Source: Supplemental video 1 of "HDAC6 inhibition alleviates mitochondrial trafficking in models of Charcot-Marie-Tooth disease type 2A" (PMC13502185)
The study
The authors put the R94Q variant of MFN2, a mitochondrial outer-membrane protein, into one copy of the gene in human embryonic stem cells (line MShef11). The variant causes the inherited nerve disease Charcot-Marie-Tooth type 2A. They turn variant and matched wild-type cells into spinal motor neurons and compare mitochondria in the axons.

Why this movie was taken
It is one of two movies cited together for the comparison of wild-type and variant axons. The file does not say which genotype this one shows. Living neurons, about day 36 of differentiation, were imaged at 37°C by widefield fluorescence with a 60x objective. A few neurons carry Mito-DsRed2, a red fluorescent protein targeted to mitochondria, shown here in grey. The view is a narrow strip, apparently along one axon; which end faces the cell body, and how far away it is, are not given. By the methods, one frame every 0.5 s for 2.5 min (301 frames). No clock or scale bar is visible.

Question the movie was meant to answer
Do mitochondria move along this axon, and if so how many, in which directions, and how steadily?

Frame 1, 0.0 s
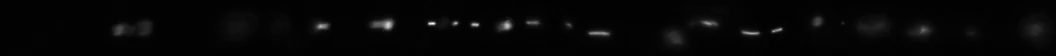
The axon is a long cable supplied from a distant cell body, and its mitochondria provide local ATP and calcium buffering. From other neurons, kinesin-1 carries them outward along microtubules and dynein carries them back. Both motors attach through Miro and TRAK adaptors on the outer membrane, while anchors such as syntaphilin hold many mitochondria in place. MFN2 sits on that same membrane: it drives outer-membrane fusion, contributes to contacts with the ER, and has been reported to bind the Miro/Milton (TRAK) complex [PMC8482798]. A faulty copy could therefore alter both mitochondrial shape and transport, and the longest motor axons would probably suffer first.

Here Mito-DsRed2 shows the mitochondria, while the axon itself is unlabelled. They lie as roughly two dozen resolvable units, sharp and hazy together, strung along one line, with dark stretches between them that probably contain axon without mitochondria. Most of the sharp ones are dots or short rods, and a few are thin rods lying along the axon, as is usual for axonal mitochondria. The broad, hazy bodies, including the one enlarged, may be clusters or mitochondria out of focus, so I would not call them swollen. A single frame cannot separate travelling from anchored mitochondria, and this distribution does not reveal the genotype.

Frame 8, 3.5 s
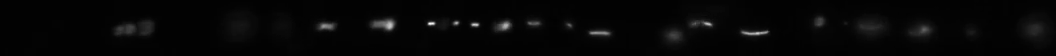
One mitochondrion is now clearly being carried along the axon, while most of its neighbours stay put. A short rod barely shifts for the first second, then runs toward the longer rod beside it, covering more than its own length, mostly between 2 and 3.5 s. A pause followed by a directed run fits a motor, probably kinesin or dynein, engaging a microtubule better than diffusion does. Without knowing where the cell body lies, I cannot say which motor.

By 3.5 s the traveller's leading end reaches the longer rod, and the signal is brightest where they meet. Overlap along a shared or neighbouring track would explain that. MFN2-dependent outer-membrane fusion is possible, but contact alone does not show that the membranes have joined or the contents mixed.

Another short mitochondrion, near the hazy cluster, creeps slightly the opposite way, too little to count as a run. The many stationary mitochondria are probably anchored or simply not driven by active motors.

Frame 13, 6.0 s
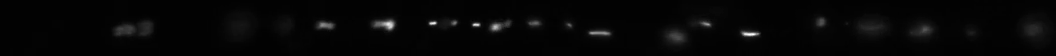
Several mitochondria now move, all in the direction taken by the first traveller, then stop within about a second. That traveller seems to finish its run alongside the longer rod: the rod's near end stays put while the far end draws in until about 5 s, leaving one shorter, brighter unit that then holds still. Full overlap explains this most simply; fusion or shortening remain possible, as nothing has re-emerged.

In the enlarged region, a hazy mitochondrion slides off a dimmer neighbour between 3.5 and 4.5 s, then parks. They were probably separate units overlapping, so this need not be fission. Near the other hazy body, a dim mitochondrion stretches into a brief streak toward it at 4 s, and most of its signal has left the original spot by 4.5 s, probably after a quick motor-driven pull.

A shared direction suggests one motor type dominates here, while short runs suggest frequent detachment or anchoring. Most neighbours remain stationary.

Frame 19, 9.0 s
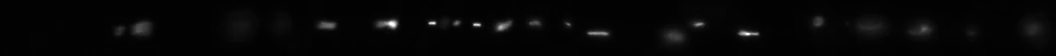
Mitochondria in this axon now move in both directions, so my suggestion that one motor type dominates was premature. In the hazy cluster near one end of the strip, a middle mitochondrion pulls away from a smaller, stationary one and reaches its neighbour on the other side, mostly between 8 and 9 s. The small one left behind could come from fission, but two overlapping units separating explains it more simply. From 8 s, a short rod along the axon shifts the opposite way, by about half its length, toward the hazy body beside it. In axons generally, microtubules point plus-end outward, so if this is one axon, opposite movements suggest that kinesin and dynein are both at work.

In the enlarged region, the bright mitochondrion that had slid off its dimmer neighbour slides back against it, recovering roughly half of that displacement by 7.5 s and then holding still. An opposing motor could do this, and so could recoil of a stretched tether. Their renewed overlap makes the pair look like one more compact, slanted body, so shortening or fusion need not be involved. Most neighbours stay in place.

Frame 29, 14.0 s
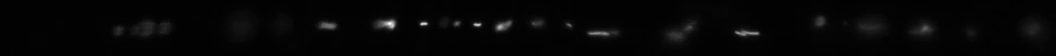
Motors are now carrying mitochondria past one another in both directions, and two earlier meetings look like passing overlap rather than fusion. In the hazy cluster, the moving mitochondrion slides across its neighbour, with the bright overlap advancing through it, then comes out on the far side by 13 s. Both dim as they part, as expected if two signals had been summing.

A rod also emerges from the bright unit that I take to be where the first traveller stopped, so complete fusion there is unlikely. It is out by 10 s, hesitates, then reverses and partly overlaps its partner again by 12.5 s. Opposing motors on one organelle, or recoil from a tether, could explain this.

Moving the opposite way to the cluster's traveller, a faint mitochondrion leaves a hazy body at about 10 s and reaches the next rod by 14 s, the steadiest run so far. Behind it, a short rod creeps, then streaks toward that hazy body after 13 s. Most others remain in place.

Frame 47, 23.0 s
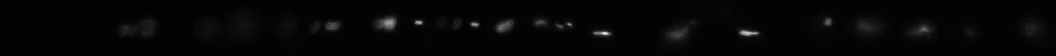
Motors keep carrying mitochondria in both directions, and one waits beside a stationary rod before apparently crossing it. The faint mitochondrion that reached this rod at 14 s stays on the arrival side for about 5 s, while the rod's far end draws in slightly and the rod brightens near the contact. Between 19 and 20 s the two compact into one bright body. A small unit emerges from the far side by 20.5–21 s and has passed the next dot by 23 s, while the rod stays behind. The faint mitochondrion probably slid across and came into focus, so lasting fusion is unlikely; brief fusion, or fission of the rod, would look similar.

Going the opposite way, the mitochondrion that crossed the cluster is now clear of it, travelling fastest until about 17 s, then in shorter steps with near-stops. At 21–22 s it slips back a little before resuming, as expected if an opposing motor or a tether briefly wins. Its haze broadens and dims, probably because it is leaving the focal plane rather than losing DsRed2.

A few dots creep slowly, perhaps against tethers; most mitochondria stay parked.

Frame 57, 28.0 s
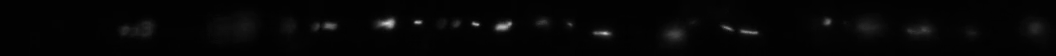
A motor now carries one small mitochondrion along the axon in the most sustained run so far, with no clear stop over 5 s. This is probably the unit that had just passed a dot at 23 s. It crosses a dim, stationary mitochondrion, emerges sharply by 25.5 s and speeds up after 26.5 s from about one body length per second to nearly twice that. At 28 s it lies over the enlarged mitochondrion, whose brightening fits summed signals; fusion cannot be judged yet. The crossed mitochondrion stays behind, so the track bypasses it.

Between 27 and 28 s, a rod shoots out of a bright unit in the same direction, leaving a thinner, dimmer partner. Separation of overlapping mitochondria is likely, though fission would look similar.

The out-of-focus mitochondrion from the cluster creeps the opposite way toward another hazy one, so bidirectional traffic probably continues. Near the middle, a hazy body loses its extension around 24.5 s, perhaps by a short pull toward it or refocusing. Most others stay parked.

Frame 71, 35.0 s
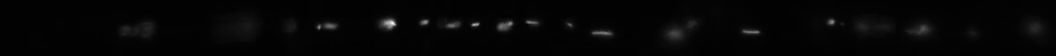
The small traveller shows that a motor can carry a mitochondrion through a crowded stretch without lasting fusion. It lingers over the enlarged mitochondrion until about 30.5 s, then leaves the far side, and the enlarged one dims, as expected if their signals had been summing. It next slips along the flank of a stationary dot, touching it at 31.5 s and lying beyond it at 32.5 s. The dot keeps its place and shape, so both probably fit side by side, perhaps on different microtubules. By 34 s the traveller reaches a dim mitochondrion and stalls there.

The rod that shot out near 28 s barely moves for 3.5 s, then restarts the same way, probably ending near the hazy body by 34 s, where it blurs. Such stop-and-go suggests motors switching on and off, or brief tethering. A mitochondrion that was hazy sharpens and shifts the same way at 35 s, though a new arrival is possible. One dot creeps oppositely; most stay parked.

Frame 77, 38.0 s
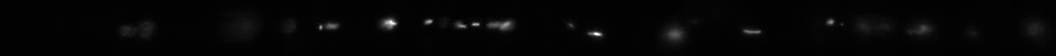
Motors carry another mitochondrion through a crowded stretch without visible merging. The rod that had sharpened by 35 s runs the way the small traveller went, reaches the enlarged mitochondrion by about 36 s and overlaps it almost completely at 37 s. The combined signal then extends from the far side, clearly by 38 s. Timing fits one continuous run of roughly a body length per second. The unit left behind keeps its place and slanted shape, so passing is likeliest. The emerging unit is dimmer and hazier, perhaps because it is leaving focus, so an exchange of partners or brief contact remains possible.

Just ahead, a short rod creeps the opposite way, away from a dim stationary mitochondrion. It may be the stalled traveller backing up, through opposing motors or tether recoil, but the two cannot be told apart.

Farther back, a rod slips in the traveller's direction while becoming shorter and brighter, perhaps two overlapping units or a tilting one. Most others remain parked.

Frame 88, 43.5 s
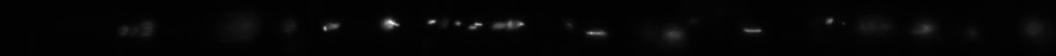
Opposing motors now appear to share single mitochondria. The unit that emerged from the enlarged mitochondrion runs on until 39 s and partly overlaps the next dot. It then backs away, sits almost still from 41 to 42.5 s, and touches the enlarged one again by 43.5 s. Kinesin and dynein alternating is likely, though tether recoil could contribute. The enlarged mitochondrion creeps the same way as this return. From 41.5 s its far end brightens into a tip, perhaps a second unit sliding out or coming into focus.

The short rod that was backing up leaves a small unit behind at 39 s and edges against the next dot by 43.5 s, fitting the separation of a stalled, overlapping pair. The rod that had become shorter and brighter lengthens and dims at 43.5 s, which supports sliding overlap or tilt rather than lasting compaction.

At 39–40 s a faint mitochondrion leaves the hazy body in the traveller's direction, then blurs out; the body dims. In the end cluster, one unit slips outward by 39 s but snaps partly back at about 43 s, so it is loosely held rather than fixed. Most others stay put.

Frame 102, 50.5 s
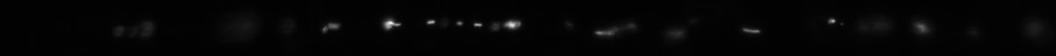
Opposing traffic continues, and the two mitochondria that had reversed now travel far enough that brief tether recoil is a less likely explanation. The returning unit slides back over the enlarged mitochondrion, making one shorter, brighter body by about 47 s. Overlap is likely, though fusion cannot be excluded until something re-emerges. The short rod that had backed against a dot passes along its flank between 46 and 48 s, then stops just short of the enlarged mitochondrion by 49.5 s. The dot stays put, so they probably slipped side by side.

Meanwhile, faint mitochondria move the opposite way from the hazy body toward the sharp rod. One appears between them at 44.5 s and lingers, perhaps the unit that blurred out earlier. A streak links this spot to the dimming hazy body at 47 s, and two units are distinct by 49.5 s. The leading one then reaches the rod while the other follows, suggesting separate cargoes, although stretching or fission remains possible. The rod itself makes only a short shift by 44.5 s; most others stay parked.

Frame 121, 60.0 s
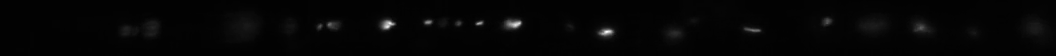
Motors bring two mitochondria, one after the other, onto the sharp rod, adding to the bidirectional traffic. The nearer follower closes in first: its streak to the rear unit persists until 53.5 s, and by 55 s it lies along the rod, where two parallel strands show. The rear one becomes compact as the streak disappears, then crosses the gap by 58.5 s. The pile-up is shorter and brighter at 60 s. Side-by-side overlap fits best; fusion remains possible, and the lost streak could also mean fission of a stretched mitochondrion. The rod holds its place, suggesting it is anchored and perhaps that its neighbours stop there.

Moving oppositely, the short rod that had stopped beside the enlarged mitochondrion restarts, touching it by 53.5 s and largely overlapping it by 60 s. A faint cluster unit also creeps that way into its neighbour. Elsewhere, a small unit separates slightly from a slanted mitochondrion, probably ending an overlap, though fission is possible. Most others stay parked.

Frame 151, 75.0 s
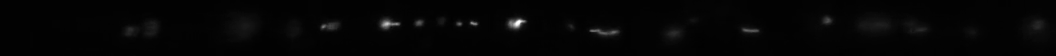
Motors carry a mitochondrion out of the pile-up on the sharp rod, so at least part of that merger was probably passing overlap rather than fusion. The pile-up loosens at 62.5 s with one unit slipping backward, and by 65 s a small unit has left its far side, in the direction the pair had been travelling. The small unit passes a dim, stationary dot by 67.5 s, slows, and reaches the enlarged mitochondrion by 72.5 s. That mitochondrion brightens and keeps a thin tail on the arrival side, as summed overlap would give, though fusion cannot be excluded. At the rod, the backward unit has overlapped it again by 67.5 s, and a thin end extends forward at 75 s, perhaps the next departure. The rod therefore looks more like a pause point than a stop, although fission could also shed units.

Farther back, a hazy unit separates from a dimming mitochondrion by 66–67 s, waits about 6 s, then streaks the same way into the next hazy body at 73–74 s. That body brightens as the source stays dim, as expected if a separate mitochondrion has moved from one to the other. Two dots drift that way too; most others stay parked.

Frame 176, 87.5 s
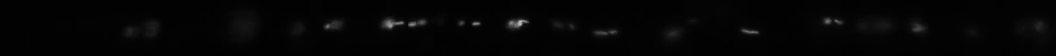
Motors carry a mitochondrion out of the enlarged body, which weakens the case for lasting fusion there. Its signal spreads forward at 79 s, a unit is nearly free by 81 s, and the original dims while keeping its curled shape. The unit moves on in the traveller's direction, brightening a stationary dot at 83.5 s as it overlaps it, and nears the next bright mitochondrion by 87.5 s. It may be the recent arrival or one that merged earlier; fission is possible.

The next departure suspected at the sharp rod follows, but not directly: the thin end draws back by 77 s, then a unit separates by 81 s. It touches the dim dot at 83.5 s and has probably passed it by 87.5 s. Farther back, a small unit emerges from a hazy body toward a dot and parks beside it by 85.5 s.

Another rod shifts the same way until 83.5 s, then returns, probably through tether recoil or brief opposing pulls. Most others stay parked.

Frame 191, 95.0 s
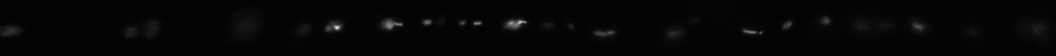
Motors carry the unit that left the enlarged body straight through its next encounter, giving the cleanest case yet of passing without lasting fusion. It covers the bright mitochondrion by 89 s, when the combined signal peaks, emerges hazily from the far side at 90 s and is free at 91 s. The one it crossed returns to about its earlier brightness and keeps its thin neighbour, as summed overlap predicts. The traveller meets the next mitochondrion by 92.5 s, and the two form a compact, brighter body at 95 s; fusion there cannot yet be judged.

The small unit parked beside a dot farther back also restarts, crosses it around 90 s and moves on, nearly pausing at 92.5–94 s. Parking was therefore temporary, not firm anchoring.

A mitochondrion enters the strip's far end from 92.5 s, moving oppositely, so traffic remains bidirectional. Elsewhere, a tiny unit appears at a rod's rear tip by 94 s: emergence from overlap or fission. Most others stay parked.

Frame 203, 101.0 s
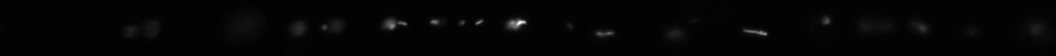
Motors reverse one mitochondrion outright and bring others into new encounters. The unit that had entered the strip's end advances slightly until 96 s, then turns, accelerates and is gone by 100 s, leaving in the main travellers' direction. A switch between kinesin and dynein probably explains this, though a tether pulling back could contribute. In other neurons, mitochondria are known to reverse rapidly in mid-run, which suggests that both motors are bound at once [PMC8319186].

The compact body formed by the long-distance traveller loosens at 96 s, which again argues against complete fusion there. By 97 s its signal stretches forward, and by 98 s the next hazy mitochondrion is about half again as bright, and it stays so. The traveller has therefore probably parked over this neighbour; fusion there cannot yet be judged. A tiny dot and a hazy unit stay behind; the dot could come from fission or from separating neighbours.

Farther back, a follower reaches the sharp rod's rear at 97 s, slips back slightly, then joins it end to end by 100 s. A dim unit similarly reaches the curled, previously enlarged mitochondrion, which brightens. Overlap fits both meetings, but fusion remains possible. One dot creeps oppositely from 97 s; most others stay parked.

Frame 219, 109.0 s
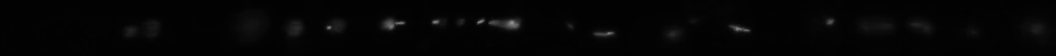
Motors appear to pull material out of the curled, previously enlarged mitochondrion, although it has not yet detached. Its bright rear end draws gradually into the body until about 106.5 s. By 107.5 s a broad, dim extension spreads from the front, in the main travellers' direction, and it nearly reaches the next short rod by 109 s. The bright end is then gone, so that end was probably a second mitochondrion sliding through, perhaps into a different focal plane. A motor stretching one connected mitochondrion, a possible prelude to fission, is also plausible.

Farther back, the follower that had joined the sharp rod end to end is probably now sliding over it. The joined body shortens from the rear while its front end holds, mainly after 105 s, is shortest and brightest at 107 s, then lengthens forward by 109 s. Brightening as it shortens fits two overlapping units, although one rod pulled rear-first against a front tether that then released would look similar.

The hazy mitochondrion that had brightened by 98 s keeps its extra signal, so the long-distance traveller is probably still parked there. A tiny dot backs slightly, then creeps oppositely onto a hazy neighbour by 107.5 s. Most others stay parked.

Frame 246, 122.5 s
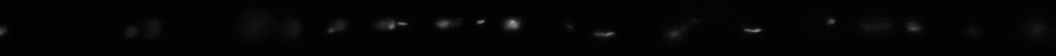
Motors carry a separate mitochondrion out of the curled one, so the extension was probably a traveller, though fission remains possible. It crosses the short rod in front, which brightens at 111 s and dims again by 113.5 s with its tilt unchanged, so lasting fusion there is unlikely. The traveller then overlaps a dim unit and reaches the next dot by 118 s, forming a hazy merged body that cannot yet be resolved.

The joined rod farther back separates by 111 s, as expected if the follower has slid across. Its front unit runs in the travellers' direction until 112 s, reverses by about one body length by 115 s, advances again, then streaks toward the hazy body ahead after 118 s. Opposing motors on one organelle, or tether recoil, could explain this. The remaining rod creeps oppositely; fission is still possible.

The hazy mitochondrion where the long-distance traveller had parked loses most of its extra brightness at 112–113 s as signal spreads forward from it. The traveller has probably slid partly off after some 15 s, so it had not fused completely.

By 116 s a mitochondrion re-enters the far end, perhaps the one that left there, then nearly stalls. Most others stay parked.

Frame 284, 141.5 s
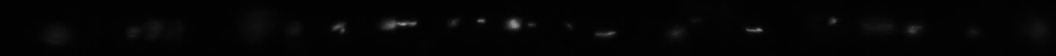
Motors move the hazy merged pair apart, so that encounter too was probably overlap rather than lasting fusion. A rod first pokes out in the travellers' direction at 124 s, then runs back across the small dot to lie on its other side by 129 s, about two body lengths in all. It covers the dot again at 132–134 s, runs on from 135 s, leaving a dim unit behind, and meets the next short rod by 141.5 s. Alternating motors fit this turn-around well, though tether recoil could contribute; fission is less likely.

Another traveller probably leaves the hazy body where the streak formed. A faint unit lies ahead of it at 129–132 s, the sharp rod lengthens slightly at 135 s, and a small unit reaches the dot beyond by 137 s, then nears the curled mitochondrion by 141.5 s. Its identity through the rod is inferred.

The long-distance traveller also seems to restart. At about 128.5 s signal leaves its last neighbour and the next hazy body brightens; from 136.5 s a faint unit leaves that body, covering about one and a half short-rod lengths per second, and reaches the end cluster by 141.5 s. The mitochondrion that re-entered the far end moves oppositely, more slowly and unevenly, almost pausing at 135–138.5 s and blurring as it leaves focus. Most others stay parked.

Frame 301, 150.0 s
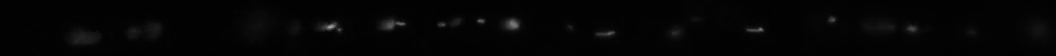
Motors carry at least three mitochondria in the main travellers' direction, including one of the movie's clearest long runs. The small unit nearing the curled mitochondrion crosses it by 144.5 s, a dot by about 147 s and a dim mitochondrion by 150 s. All three keep their places, strengthening the case for passing without lasting fusion. Ahead, the traveller at the short rod emerges hazily by 144.5–146 s and covers the next resident by 148.5 s. At 150 s a bright rod lies forward of the small dot left behind, with haze ahead of it: traveller and resident may still overlap, or the resident may have moved too.

Farther along, a faint unit probably crosses the cluster, pauses, then meets the opposite-moving mitochondrion by 150 s. That one had almost stopped from 144.5 s.

Overall, this axon supports bidirectional, mostly stop-and-go transport, biased one way, among many parked mitochondria. Neither the cell body's direction nor the genotype can be inferred.

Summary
The axon relies on motors to distribute mitochondria while anchors probably hold many in place. In other neurons, kinesin moves them outward and dynein moves them back. Here, runs began by 3.5 s, and opposite movements were clear by 9 s. About four or five mitochondria account for most of the favoured-direction traffic, each making long stop-and-go journeys. The longest can be followed with reasonable confidence from the sharp rod at 63 s: it stopped at the enlarged resident (72–79 s), ran on through several residents (81–92 s), parked over a hazy one from 98 to about 112 s, waited in the next until 136.5 s, then crossed the end cluster by 146 s. Its identity during pauses is inferred, partly from residents gaining and losing signal as it came and went. Other units turned around at about 35–49, 39–47, 96–100, 112–115 and 124–129 s, which probably reflects alternating motors, although tether recoil could contribute. Oppositely, one mitochondrion left the end cluster at 9–28 s and another entered the far end by 116 s, almost stopping by 144.5 s. Many residents, including two sharp rods, stayed near their starting positions. Meetings usually brightened the signal, then a unit emerged while the resident remained. Passing overlap explains this better than lasting fusion, but brief fusion and some fission cannot be excluded.

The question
This movie answers the question partly. Mitochondria clearly move, and they move both ways. Of the 20–24 units visible at any time, roughly seven or eight travel far. I estimate four or five in the favoured direction, whose journeys break into some 25–30 legs, and about six clear movements the other way, including turn-arounds. These are not exact counts, because overlap and defocus break identities. Most movement is stop-and-go, with pauses from about 1 s to 15 s or more. The steadiest favoured runs (20–28, 81–92, 137–146 and 142–150 s) cover a bit more than one to nearly two short-rod lengths per second. Opposite movements are slower, under one. Outward and return traffic cannot be assigned without the cell body's direction. One axon of unknown genotype also cannot show what R94Q does.

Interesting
1. Travellers repeatedly cross residents that keep their place and shape (30–32.5, 82–91, 144.5–150 s), and several measured residents return to within about 5% of their earlier brightness. They may use neighbouring microtubules and avoid lasting fusion. I am fairly confident of passing, less so that no contents are exchanged, because an even swap would leave brightness unchanged. Photoactivating a matrix marker in one mitochondrion would test this.

2. Travellers often pause beside or over residents (14–19, 72–79, 98–112 s) before leaving. Shared anchors, local calcium or microtubule ends could favour stopping there. My confidence is low to moderate, since residents are the only visible landmarks. Kymographs could compare pauses with randomised positions, alongside imaging of syntaphilin, calcium and microtubule ends.

3. Single mitochondria seem to reverse, and movement against the favoured direction is slower. In other neurons rapid reversals suggest that kinesin and dynein are bound to one mitochondrion together [PMC8319186]. I am moderately confident of the reversals here; the speed difference rests on few movements, and tether recoil or a second neurite in the strip could contribute. EB3 comets with an axon label would establish polarity and neurite number, and acute inhibition of each motor would test its role.

